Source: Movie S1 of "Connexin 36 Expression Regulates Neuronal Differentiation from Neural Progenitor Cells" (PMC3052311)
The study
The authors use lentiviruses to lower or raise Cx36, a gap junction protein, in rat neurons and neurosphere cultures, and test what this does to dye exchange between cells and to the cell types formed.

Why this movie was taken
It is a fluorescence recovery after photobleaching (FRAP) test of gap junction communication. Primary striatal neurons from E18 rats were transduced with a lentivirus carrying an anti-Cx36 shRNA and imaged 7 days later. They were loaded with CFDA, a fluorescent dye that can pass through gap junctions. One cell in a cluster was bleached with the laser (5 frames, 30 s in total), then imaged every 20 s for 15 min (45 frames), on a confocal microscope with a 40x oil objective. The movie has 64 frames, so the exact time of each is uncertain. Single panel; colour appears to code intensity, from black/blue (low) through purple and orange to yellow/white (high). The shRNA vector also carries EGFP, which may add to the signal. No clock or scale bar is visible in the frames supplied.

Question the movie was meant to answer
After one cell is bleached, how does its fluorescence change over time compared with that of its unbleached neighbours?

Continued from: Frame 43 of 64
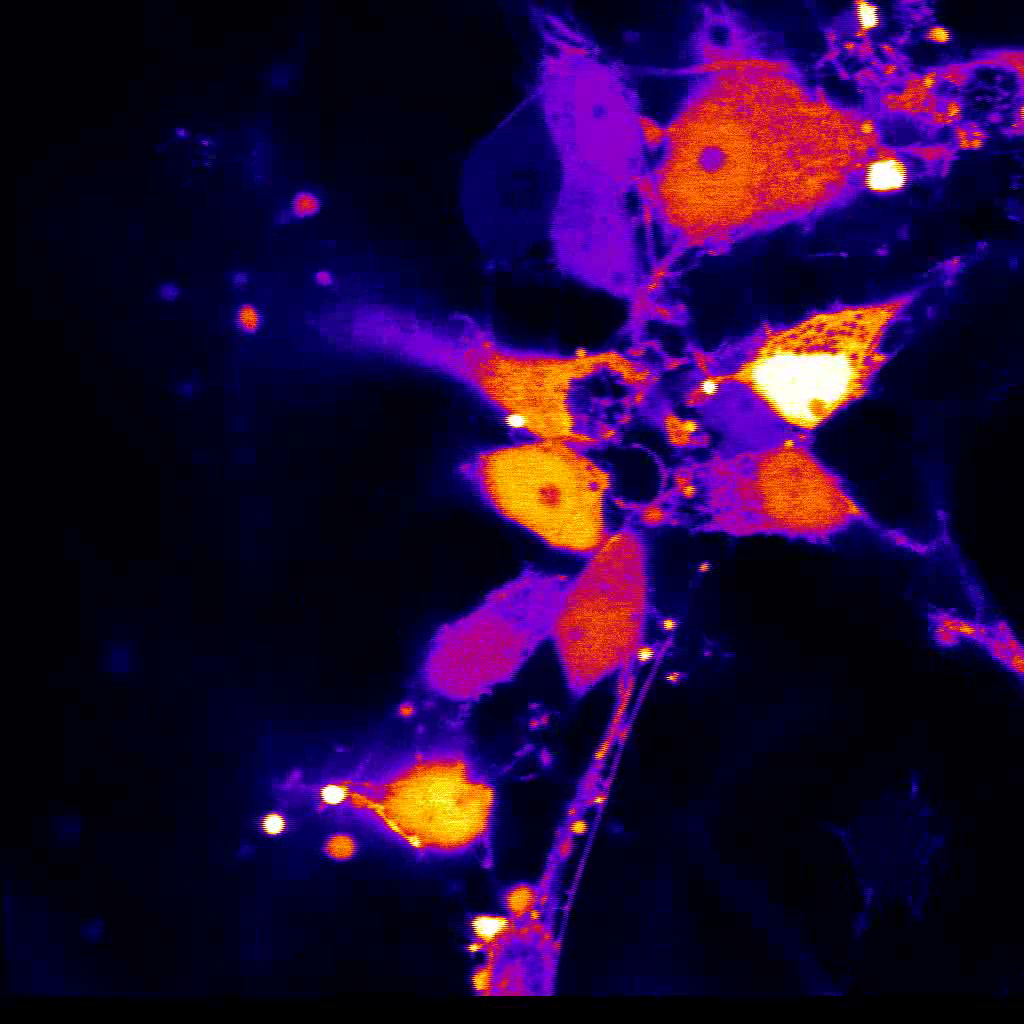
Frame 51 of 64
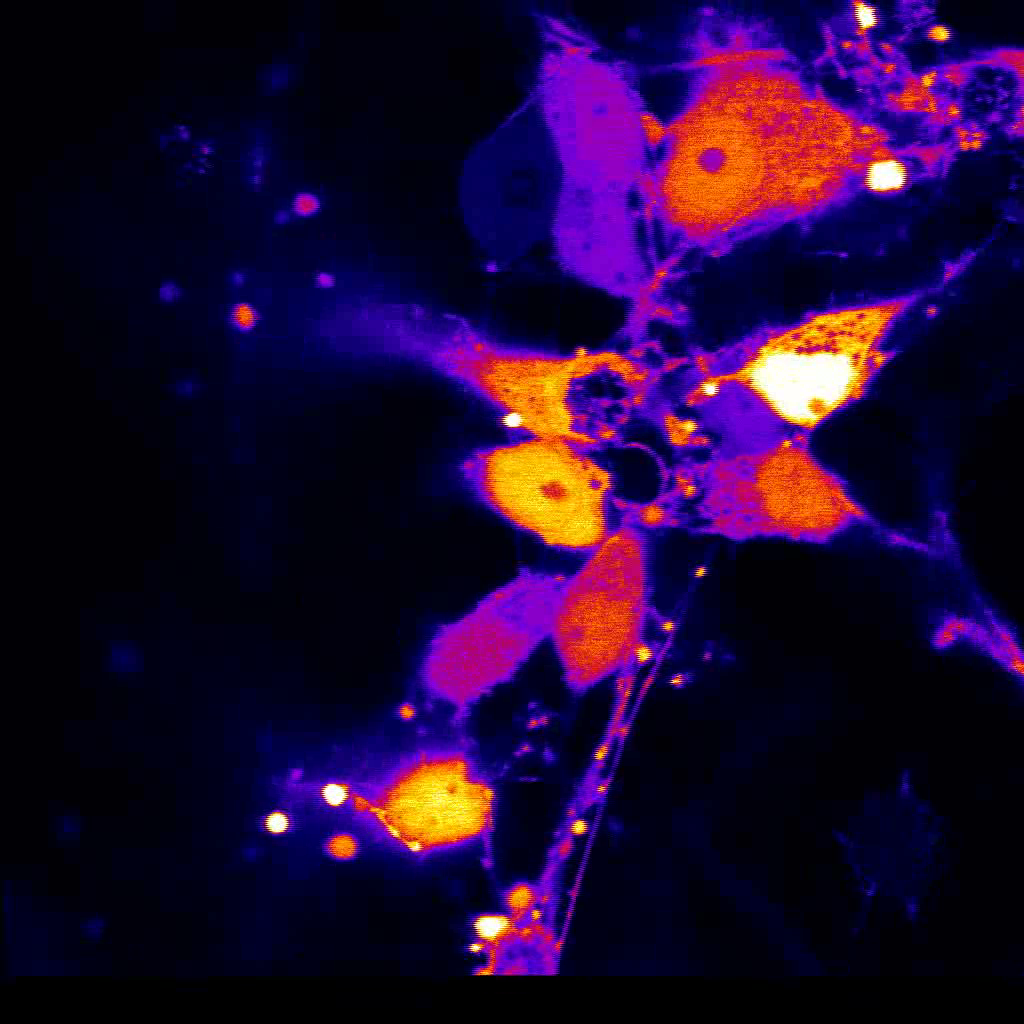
The bleached neuron brightens slightly again, by about 8%. The large neuron, a few distant neurons and the neuron below rise by roughly 3% at the same time, so part of this is focus or detection drift, but a small net gain remains. The gain is mostly nuclear and could be late internal redistribution, ester cleavage or a trickle from elsewhere. The cell is still only about a quarter as bright as before the bleach. Its nucleus stays about a third brighter than its cytoplasm, and both exceed their counterparts in the neuron below, while the faint neighbour stays dim across the same sharp border. The lack of levelling is what weak coupling after Cx36 knockdown predicts, although trapped EGFP could still hold part of each step.

The large neuron no longer fades, which makes focus or detection drift a likely cause of much of its earlier dip, and gives no sign of a donor draining into the target.

The cells remain motile: the bright neuron's process reaches outward again as a thin strand, reversing its earlier shortening, probably as its growth cone explores. A fine strand beside the neurite bundle can now be followed farther toward the cluster, through growth, tightening or a shift into focus.

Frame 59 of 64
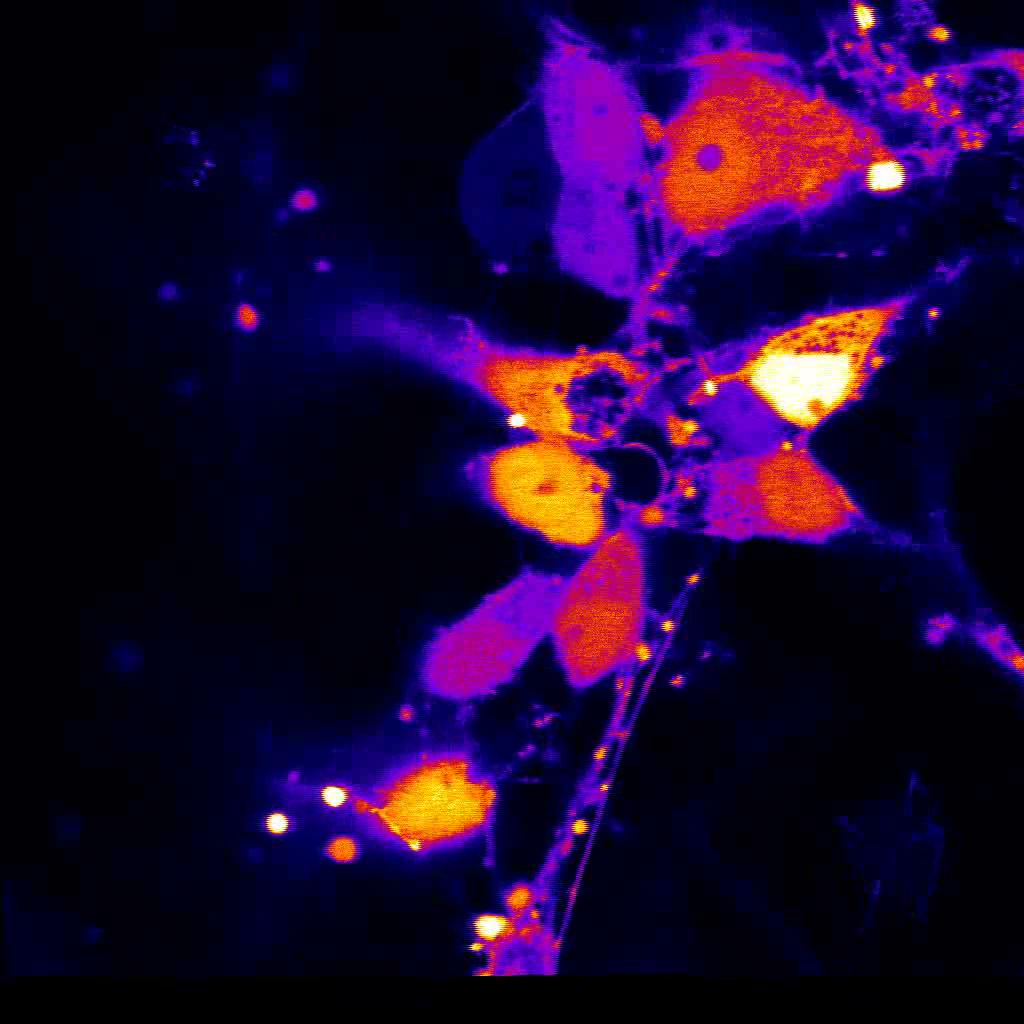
The bleached neuron holds its level, about a quarter brighter than the neuron below it, so there is still no substantial refilling. The faint neighbour is also unchanged behind its sharp border. This late in the recording, the persisting step between touching cells again fits weak coupling, with trapped EGFP still the main alternative.

The large neuron dims again by about 5%, but several neurons in the middle of the cluster that do not touch the target lose as much or more, so its loss is not evidence of donation. Slow leakage, imaging bleach or focus drift could each cause this shared fading. The target escapes most of it, so a small inflow or continued ester cleavage may be offsetting its losses. Focus is probably shifting, since the nucleolus of one central neuron loses contrast.

The bright neuron's outer strand shortens again, probably as its growth cone retracts, while the process of the neuron below it grows fainter and thinner, through thinning or loss of focus. A round, dye-filled bead beside the bright neuron's process becomes more prominent, probably a small varicosity or bleb.

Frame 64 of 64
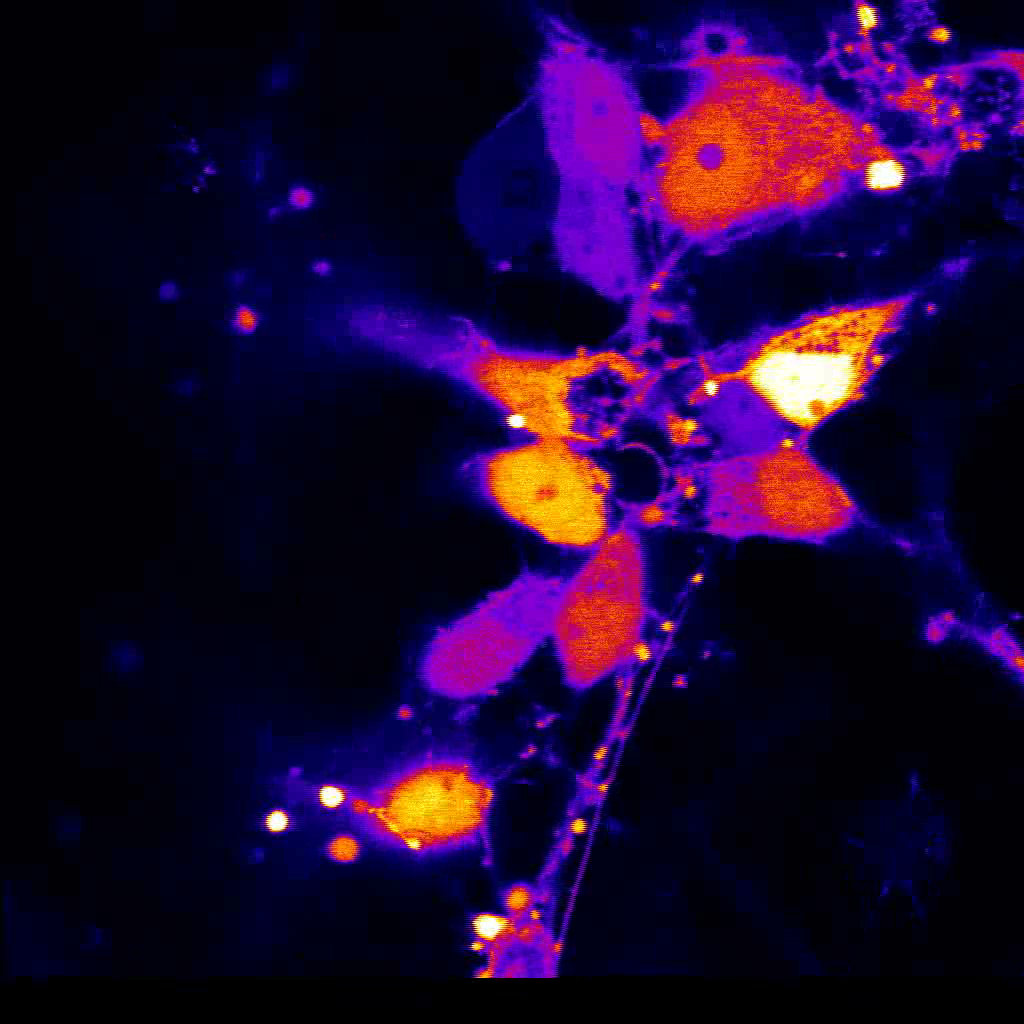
The bleached neuron ends the recording on its low plateau, at no more than about 27% of its starting brightness, with no visible late refilling. It is brighter than the neuron below by roughly a quarter in both nucleus and cytoplasm. Several unbleached neurons also have nuclei brighter than their cytoplasm, so the target has regained its usual internal distribution. Passive flow from the lower neuron alone could not lift the target above it, which favours reserves of its own, ester cleavage and redistribution within each cell, although bound dye or EGFP could also hold a difference between them.

The faint neighbour stays dim behind its sharp border, and the large neuron remains much brighter without a clear further loss. Overall, the target recovers early, partially and then nearly stops, which fits poor coupling after Cx36 knockdown. This cluster cannot show that the knockdown is the cause, and the paper's control movie does not supply the contrast: its bleached cell regains only about 7% of its signal beside a much brighter neighbour.

The bright neuron's outer process neither extends nor retracts clearly and becomes more diffuse, while the isolated, probable growth cone rearranges its fingers, so some neurites remain motile to the end.

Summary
CFDA enters rat striatal neurons as an uncharged ester and is cut to a charged dye, small enough to cross gap junctions, so a bleached cell should refill if its neighbours are coupled. Here shRNA has been lowering Cx36 for seven days. Times assume about 20 s per frame and are approximate, because 59 frames follow the bleach rather than the 45 described. In frames 1–5 the neurons held dye steadily. At frame 6 the laser removed about 97% of the signal from the brightest one; its faint neighbour and the cytoplasm of the neuron below lost about three quarters. By frame 11 (under 2 min later) the target's cytoplasm had regained about a fifth of its signal while its nucleus lagged. The nucleus matched the cytoplasm near frame 23 (about 6 min), overtook it, and levelled off near frame 33 (about 9 min), as the lower neuron's nucleus faded. From then to frame 64 the target crept from about 25% to at most 27% of its start, ending about a quarter brighter than the lower neuron. The faint neighbour stayed dim, and distant cells drifted down by about 15%. Neurites kept remodelling, and a few round dye-filled beads appeared beside them.

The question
The bleached neuron recovers early and partially, then nearly stops far below its starting brightness (frames 6, 11, 27, 51, 64). Its start was saturated on the display, so 27% is an upper limit. The large neighbour stays much brighter and dims no more than distant cells. The faint neighbour, which also lost signal, regains only a trace despite its long border with the target. Only the lower neuron falls as the target rises, but its visible loss is no more than about a fifth of the target's gain in this plane, and its cytoplasm is dimmer than the target's from frame 7 on, so internal mixing explains it better than donation. The movie answers clearly how fluorescence changed, but only partly whether coupling is low: EGFP, neurite reserves and ester cleavage could contribute. The paper's control FRAP movie does not show the knockdown is responsible, since its bleached cell regains only about 7% beside a much brighter neighbour; one cell per condition, with an unstated type of control, cannot settle it.

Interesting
First, the target's nucleus refills over minutes after its cytoplasm (frames 7–33), and the lower neuron shows the reverse, a bright nucleus emptying into bleached cytoplasm (frames 6–23). Free dye should cross in seconds, whereas EGFP re-equilibrates within about 5 min in cultured cells (PMC2843706), so EGFP or protein-bound dye may carry part of the recovery. I am confident of the lag, less of its cause. Repeating the bleach with EGFP alone, and with CFDA plus a spectrally distinct reporter, would separate them.

Second, the target and lower neuron reach the same level near frames 27–31 but then cross, while the faint neighbour stays separate throughout. Crossing argues against free exchange or an open cytoplasmic bridge, though clipping of the lower cell keeps my confidence moderate. Bleaching only one of such a pair, with and without carbenoxolone, then injecting a large dextran to reveal bridges, would test it.

Third, the bright central neuron rounds its lower end and narrows its contact with the cell beneath without fully separating, and its nucleolus shifts by about half its own width (frames 11–27). Soma retraction or nuclear movement is plausible; focus drift makes confidence moderate. Z-stacks with membrane and nuclear labels, in control and knockdown cells, would test whether Cx36 matters.

